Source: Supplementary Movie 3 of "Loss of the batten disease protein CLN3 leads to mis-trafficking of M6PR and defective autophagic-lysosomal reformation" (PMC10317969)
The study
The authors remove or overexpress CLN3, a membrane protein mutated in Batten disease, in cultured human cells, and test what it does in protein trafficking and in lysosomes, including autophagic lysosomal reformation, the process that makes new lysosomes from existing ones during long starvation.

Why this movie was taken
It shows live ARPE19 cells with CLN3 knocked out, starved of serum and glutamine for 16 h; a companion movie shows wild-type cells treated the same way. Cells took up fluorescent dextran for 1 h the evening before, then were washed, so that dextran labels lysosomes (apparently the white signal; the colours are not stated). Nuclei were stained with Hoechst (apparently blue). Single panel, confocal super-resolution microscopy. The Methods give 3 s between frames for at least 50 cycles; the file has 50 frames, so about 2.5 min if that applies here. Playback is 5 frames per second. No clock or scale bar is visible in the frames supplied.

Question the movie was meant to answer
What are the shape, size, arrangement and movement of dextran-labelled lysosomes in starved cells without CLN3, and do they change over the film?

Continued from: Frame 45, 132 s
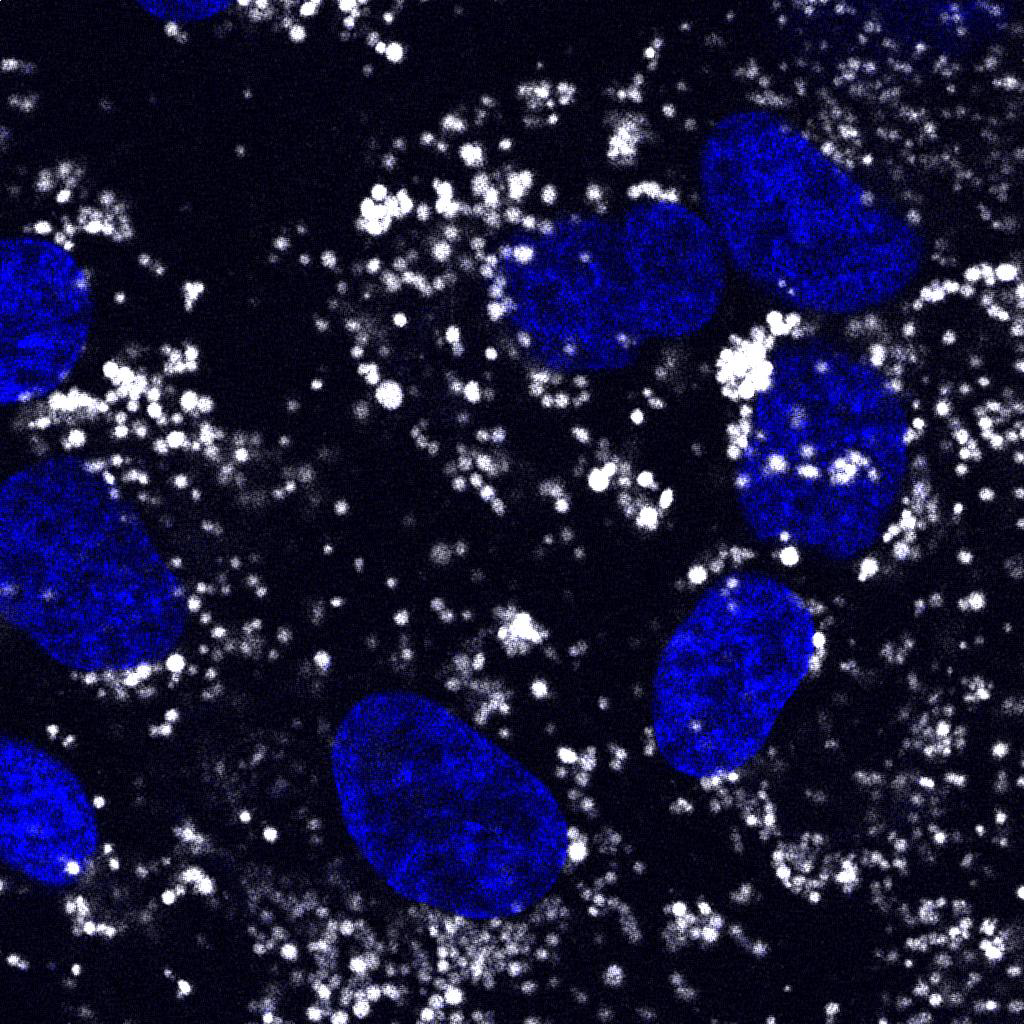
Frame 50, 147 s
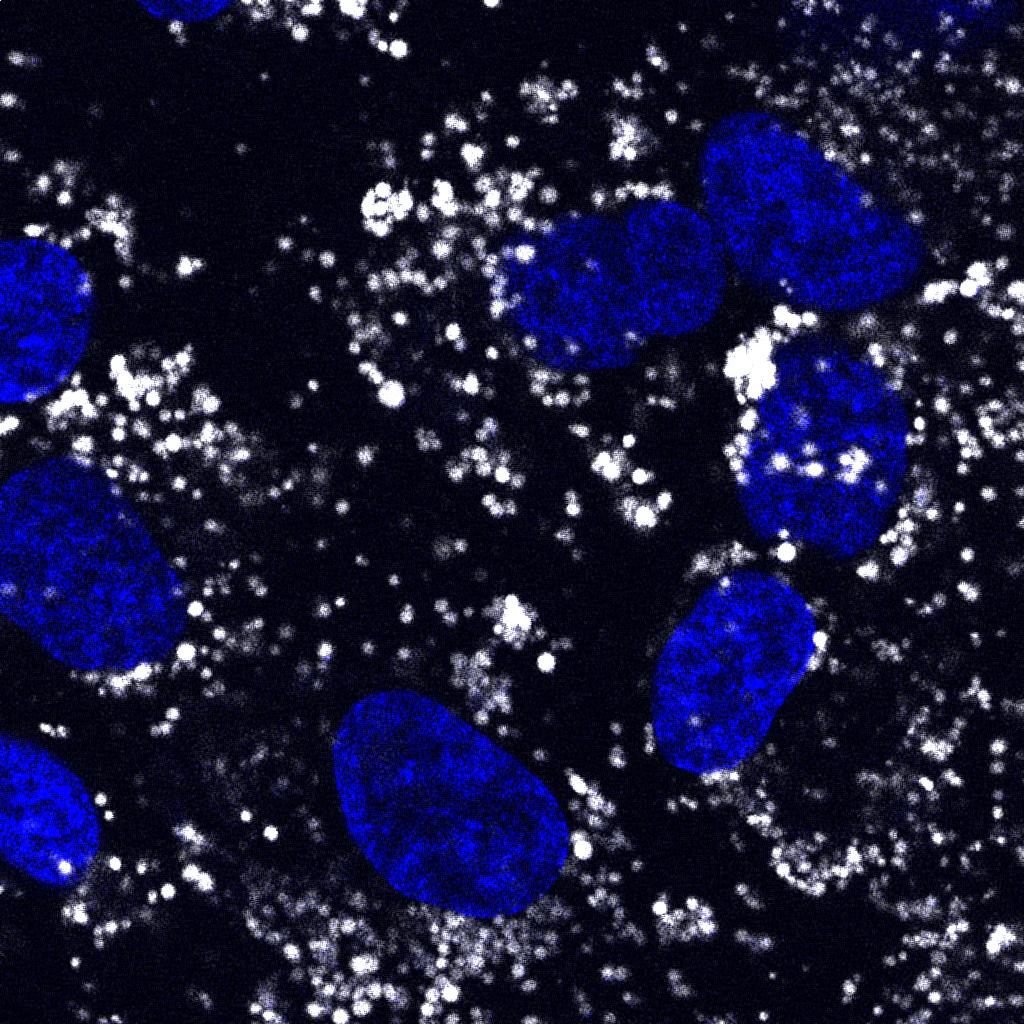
Over these last seconds, the lysosomes without CLN3 keep separating and regrouping, and most of their linear arrangements resolve into round bodies. Beyond the indented nucleus, the long arc breaks into clumps and a short streak. The bar above the paired nuclei opens into a beaded row. Both changes favour aligned lysosomes over tubules. The exception is the faint thread left of the paired nuclei, parts of which are still detectable to the end, with no separate fragment seen leaving it.

Beside the lower central nucleus, a group stretches along the nuclear edge by 141-147 s, led by an elongated bright lysosome. A short tubule is possible, but a row moving together along a microtubule is likelier, and no cut is seen. A lone lysosome drifts steadily toward the bright-cored clump without docking, while the bright one above the lower right nucleus vanishes between 144 and 147 s, by leaving focus or running fast.

So the lysosomes remain mobile, clustered and overwhelmingly rounded throughout. One thin tubule-like thread forms but is not seen to be cut. That fits reduced or stalled reformation, but the short film and dextran-poor tubules limit the claim, and attributing it to CLN3 loss depends on comparison with wild type.

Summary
Cells endocytose dextran and deliver it to lysosomes, where it stays undigested and reports both lysosomes and the autolysosomes they form with autophagosomes. In other cells, prolonged starvation makes autolysosomes extend membrane tubules that are cut into new lysosomes. In these CLN3-knockout cells, starved for 16 h, dextran-loaded lysosomes are rounded, crowded beside nuclei and variably loaded from 0 s. They move by jostling and short shifts, probably diffusion plus motor-driven runs on microtubules. The group above the lower central nucleus opens into a ring by 78 s, then condenses by 102–108 s and stays compact. The streak at 48–57 s is probably lysosomes travelling in a row, and the arm at 96 s is a pair of lysosomes docking on a cluster. The row over the indented nucleus looks continuous at 0 s but is beaded within about 10 s. One thin, dextran-poor thread left of the paired nuclei appears at 30–36 s, shrinks to a stub by 60–66 s, regrows by 72–78 s and spans the gap to the next lysosomes at 126–129 s. Contacts, docking and separation therefore dominate; tubule growth is rare, and no cutting is seen.

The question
Largely answered for this field. Starved lysosomes without CLN3 are overwhelmingly small, round bodies, typically about 1/20 of a nucleus across, with a minority of larger ones; the largest followed is about 1/9. They form perinuclear clusters, rings and short chains, with others scattered. They are mobile over short distances. Their arrangement changes but their general shape does not: compare 0, 78 and 147 s. Linear forms are mostly rows of touching lysosomes, as over the indented nucleus (0, 39, 117, 147 s); the exception is the thread (36, 78, 126 s). The companion wild-type cells, starved in the same way, show thin, smooth dextran tubules that repeatedly extend and withdraw from lysosome groups, one of them about a third of a nucleus long, against about a sixth for the longest thread here. Their round lysosomes also look smaller relative to nuclei. This fits impaired reformation without CLN3. However, each genotype is one field in one plane for about 2.5 min, assuming 3 s frames. An automated count of elongated objects separated the movies poorly, because touching lysosomes count too. Absolute sizes cannot be given without a scale bar.

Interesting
1. The thread left of the paired nuclei shortens and regrows from one lysosome, then persists for over a minute without visible cutting. In other cells a control tubule budded off after about 30 s, whereas with VPS34 inhibited one reached toward another lysosome and persisted for about 300 s (PMC4585463). CLN3 loss might therefore spare some tubule growth but hinder cutting. Confidence is low: it is one thread, and focus changes could mimic growth. LAMP1 with a microtubule marker and fast z-stacks, in both genotypes, would test it.

2. The patchy larger body in the cytoplasm left of the paired nuclei brightens gradually, not in one step: by roughly half over the first 70 s, then up to display saturation. A lysosome stays pressed against it. Repeated kiss-and-run transfer of dextran is possible, and one full fusion is unlikely. Confidence is low, because a nearby lysosome rosette dims over the same time, as slow focus drift would produce. Two dextran loads of different colours and z-stacks would test mixing.

3. The cluster beside the indented nucleus is loose at 0 s, sends a chain along the nuclear edge at 78 s and is densely packed at 117–147 s. The packing is clear; its cause is not. Dynein-driven gathering or stronger tethering is possible. Labelling microtubules and centrosomes, and inhibiting dynein, would test this.

